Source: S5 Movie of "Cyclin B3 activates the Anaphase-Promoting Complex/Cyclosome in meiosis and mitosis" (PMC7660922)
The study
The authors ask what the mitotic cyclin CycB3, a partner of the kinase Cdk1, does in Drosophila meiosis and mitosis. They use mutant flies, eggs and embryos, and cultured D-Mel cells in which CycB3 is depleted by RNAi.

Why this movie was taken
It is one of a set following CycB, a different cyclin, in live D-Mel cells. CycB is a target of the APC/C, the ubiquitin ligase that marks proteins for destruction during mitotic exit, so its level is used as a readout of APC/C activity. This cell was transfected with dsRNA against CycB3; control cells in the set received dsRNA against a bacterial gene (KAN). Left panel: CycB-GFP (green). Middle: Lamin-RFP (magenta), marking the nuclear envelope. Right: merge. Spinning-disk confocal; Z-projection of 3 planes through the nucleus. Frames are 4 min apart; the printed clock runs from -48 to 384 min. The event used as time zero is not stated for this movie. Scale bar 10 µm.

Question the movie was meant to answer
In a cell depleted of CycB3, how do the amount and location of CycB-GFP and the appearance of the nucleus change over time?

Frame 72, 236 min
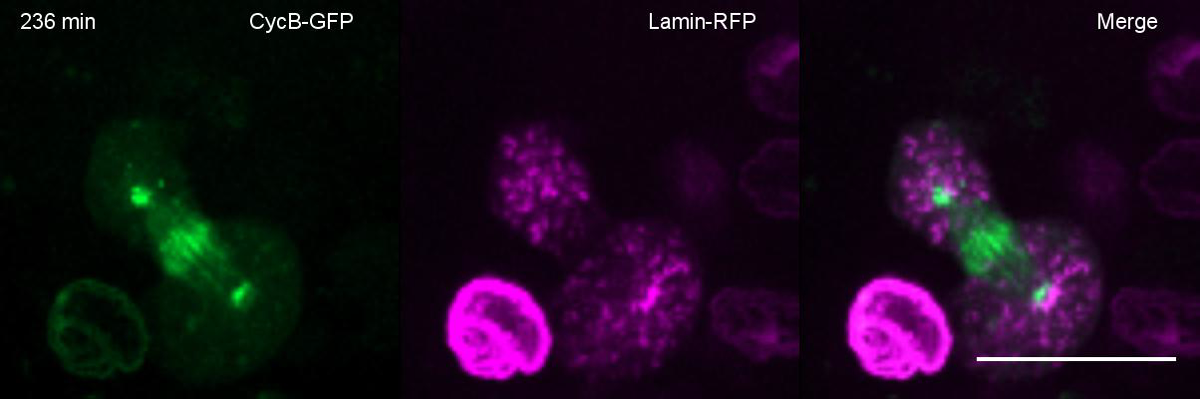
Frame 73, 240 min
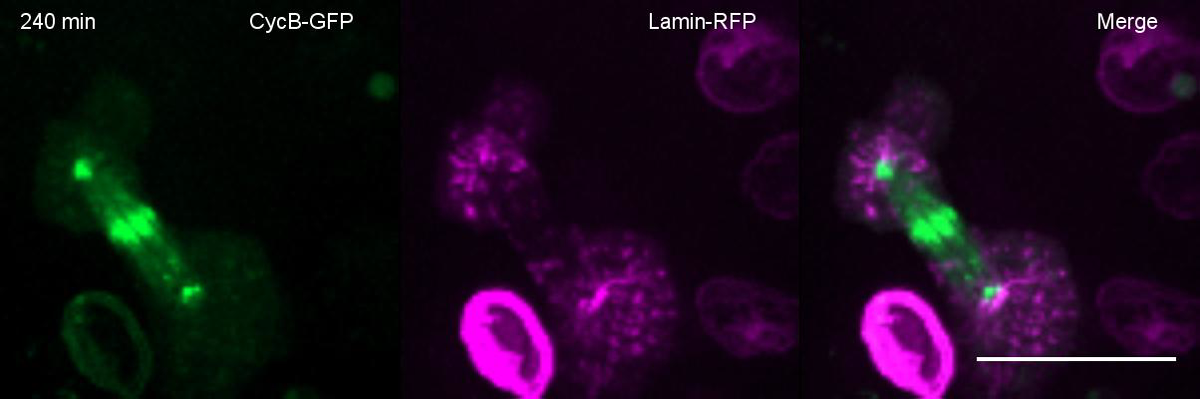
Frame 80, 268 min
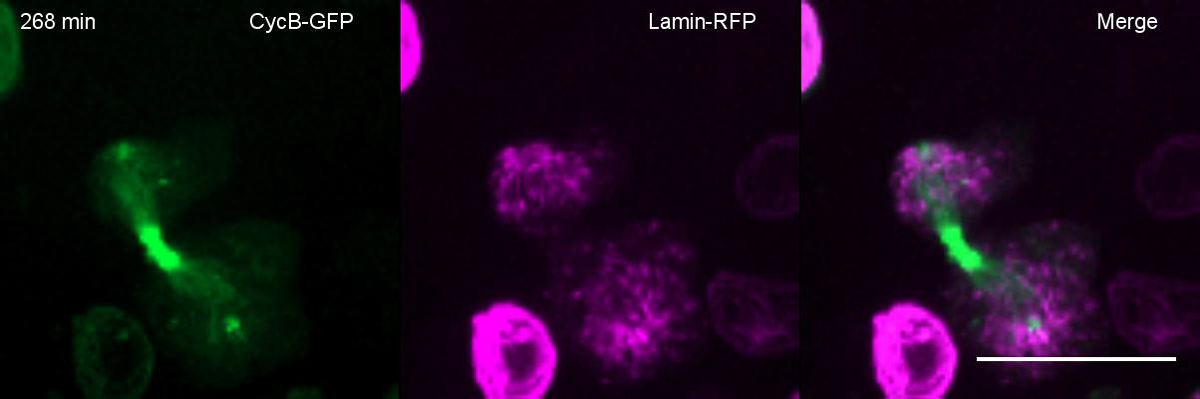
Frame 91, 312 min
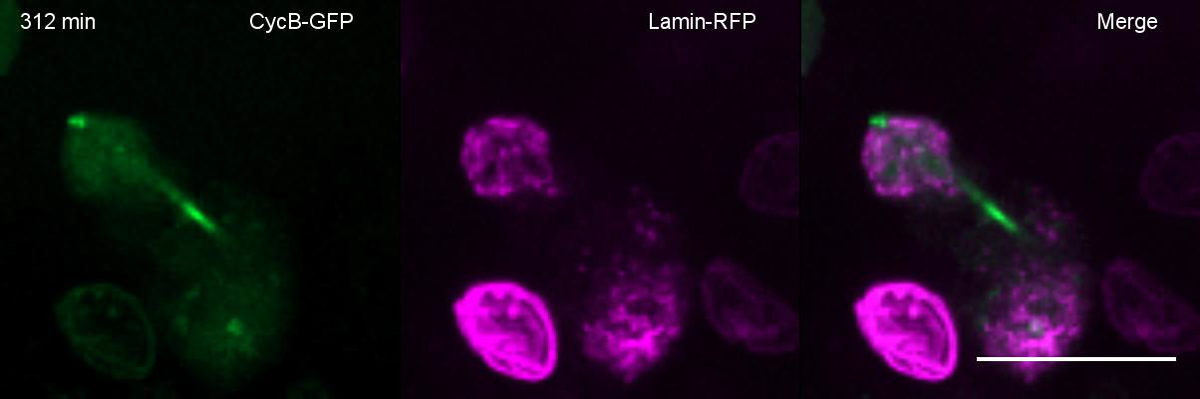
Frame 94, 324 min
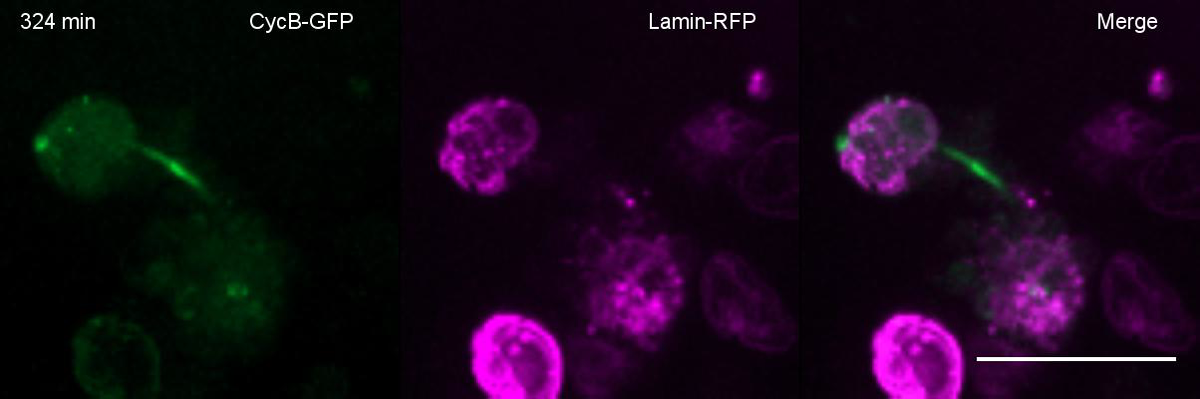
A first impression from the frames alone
CycB builds up in a very bright midzone bar during constriction. Seen: the loose mid-spindle streaks at 232 to 236 min become two side-by-side blocks at 240 min. They then form one bar at 248 min that outshines both poles and the earlier spindle, while cytoplasmic CycB shows no matching gain. Known, as cited in the summary: S2 midzone CycB is normally faint but becomes more visible when Cdk1 is inhibited before CycB is destroyed. Inference: CycB may load onto bundled antiparallel microtubules when Cdk1 activity is low, and may be sheltered from the APC/C there. Compression of existing CycB-coated fibres or kinetochores in the neck is the main alternative.

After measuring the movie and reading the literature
Cyclin B collects in a dividing cell's waist
In one fly cell depleted of CycB3 that pinched in two while still holding cyclin B, cyclin B brightened into a bar across the middle of the spindle and then thinned into the thread joining the daughters; the authors call it chromosomes, but its later fate fits spindle-midzone fibres better, although no fibre or DNA marker was imaged.

What cannot be tested comes first. The evidence is one cell, with no DNA, tubulin or Feo marker, no full z-stack and no Cdk1 readout. Where CycB binds, and why, is therefore inferred.

What is seen: this CycB3-depleted cell stays in mitosis for almost four hours, then cleaves while CycB-GFP is still abundant. Between 232 and 248 min the loose equatorial streaks become a compact bar as the poles move from 6.5 to 10.4 µm apart. The bar clips the display, so its brightness is bounded only from below. Cytoplasm, poles and a bystander nucleus show no matching step.

Is CycB added, or only squeezed together? Signal above cytoplasm rises about 1.5-fold by 240 min in two separate measures, and the bar's share of cell signal goes from 0.17 to 0.23. Against this, width falls 1.3-fold, raw central signal barely rises, whole-cell signal rises about 15%, and by 248 min the clipped cross-section gain is only 1.07-fold. A three-plane projection could produce much of the gain. I cannot choose between them.

What is it sitting on? The paper prints this cell in Fig 2D, arrows the bar at 240 min, and says chromosomes. In the one H2A no-anaphase cell (S2), chromatin does lie across the waist just before the cut, so chromosomes may well contribute at 236-244 min. But there chromatin leaves the neck within about 6 min and gains lamin, from 1.25 to 3.7 times the cell median. The S5 bar instead thins into a bridge thread that stays lamin-poor and is traceable to about 368 min. The later bar therefore looks like midzone fibres, by comparison across two cells.

The bar is absent in 2 of 2 CycB-GFP cells that reach anaphase, but these have lost most CycB, so they do not show that CycB3 loss matters beyond leaving CycB undestroyed.

The suggested shelter from the APC/C is contradicted: the bar's share of cell signal falls from 0.20 at 248 min to 0.03 at 344 min, faster than the cell as a whole. Thinning and clipping limit precision.

The nearest known paper is Afonso et al. 2019 (PMC6706241): undegraded CycB1 goes to midzone microtubules in S2 cells when Cdk1 is inhibited in metaphase, depending on Aurora B and Subito. What is left as new is one cell doing something similar after CycB3 RNAi, and a doubt about a printed label.

Verdict: a real and partly reported structure, probably midzone in its later phase, and a modest new case of a known kind.

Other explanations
1. Chromosomes/kinetochores (the authors' reading): about 25% for the persistent bar, about 50% as a contributor at 236-244 min. For: plate position, two side-by-side blocks, puncta in the half-spindles, and H2A across the waist before the cut in S2. Against: lamin-free thread lasting over 100 min; H2A leaves the neck within about 6 min and gains lamin.
2. Compaction, or more of the spindle entering the 3 imaged planes, as the only cause of brightening: about 50%. For: width halves; raw central signal rises little; whole-cell signal rises about 15% with it. Against: excess up at least x1.47 at nearly constant axial length, share of cell signal up 0.17 to 0.23, both lower bounds.
3. Focus, gain or bleaching artefact: under 5%. Cytoplasm, poles and bystander steady. Clipping is real but understates the bar.
4. Bleed-through from lamin: under 5%. Lamin is lower on the bar than in the cell.
5. Overexpression of CycB-GFP driving ectopic microtubule binding: cannot be excluded; S3 and S4 carry the tag without a bar but also without much CycB left.

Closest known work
PMC6706241 (Afonso et al. 2019, opened by passage): in Drosophila S2 cells a residual CycB1 pool lies at midzone and midbody; with Cdk1 inhibitor in metaphase CycB1 is not fully degraded and becomes visibly associated with midzone microtubules, which is lost after Subito RNAi and depends on Aurora B. Same: fly cells, undegraded CycB, midzone/bridge position. Differs: drug and tubulin marker there; CycB3 RNAi, spontaneous cleavage after about 4 h and no microtubule marker here. Left as new: only the occurrence after CycB3 RNAi without a Cdk1 drug, in 1 cell, and the alternative label for the Fig 2D arrow.
PMC7660922 (source, opened): shows the same bar, assigns it to chromosomes.
Not opened, seen only as search openings: PMC2991249 (C. elegans CYB-3) and PMC5100870 (fly meiotic cyclins), search 34; PMC1894651 (Polo at midzone needs Feo/Klp3A), search 26.

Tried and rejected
A check used pole coordinates 50 px off; discarded and redone in a check. The window peak/cytoplasm ratio is contaminated by neighbours, debris and clipping; not used, and S3/S4 were judged from brightened frames. The first decay estimate used a fixed threshold that exaggerates the loss of a thinning object; replaced by the background-subtracted measure of a check, which agrees in direction. S6 shows no CycB3-GFP bar during cleavage, but that is another protein. Clipped intensities could not be recovered. The puncta in the half-spindles at 244-252 min could be kinetochores; not tested. Searches 27, 28 and 30-34 found nothing closer than PMC6706241.

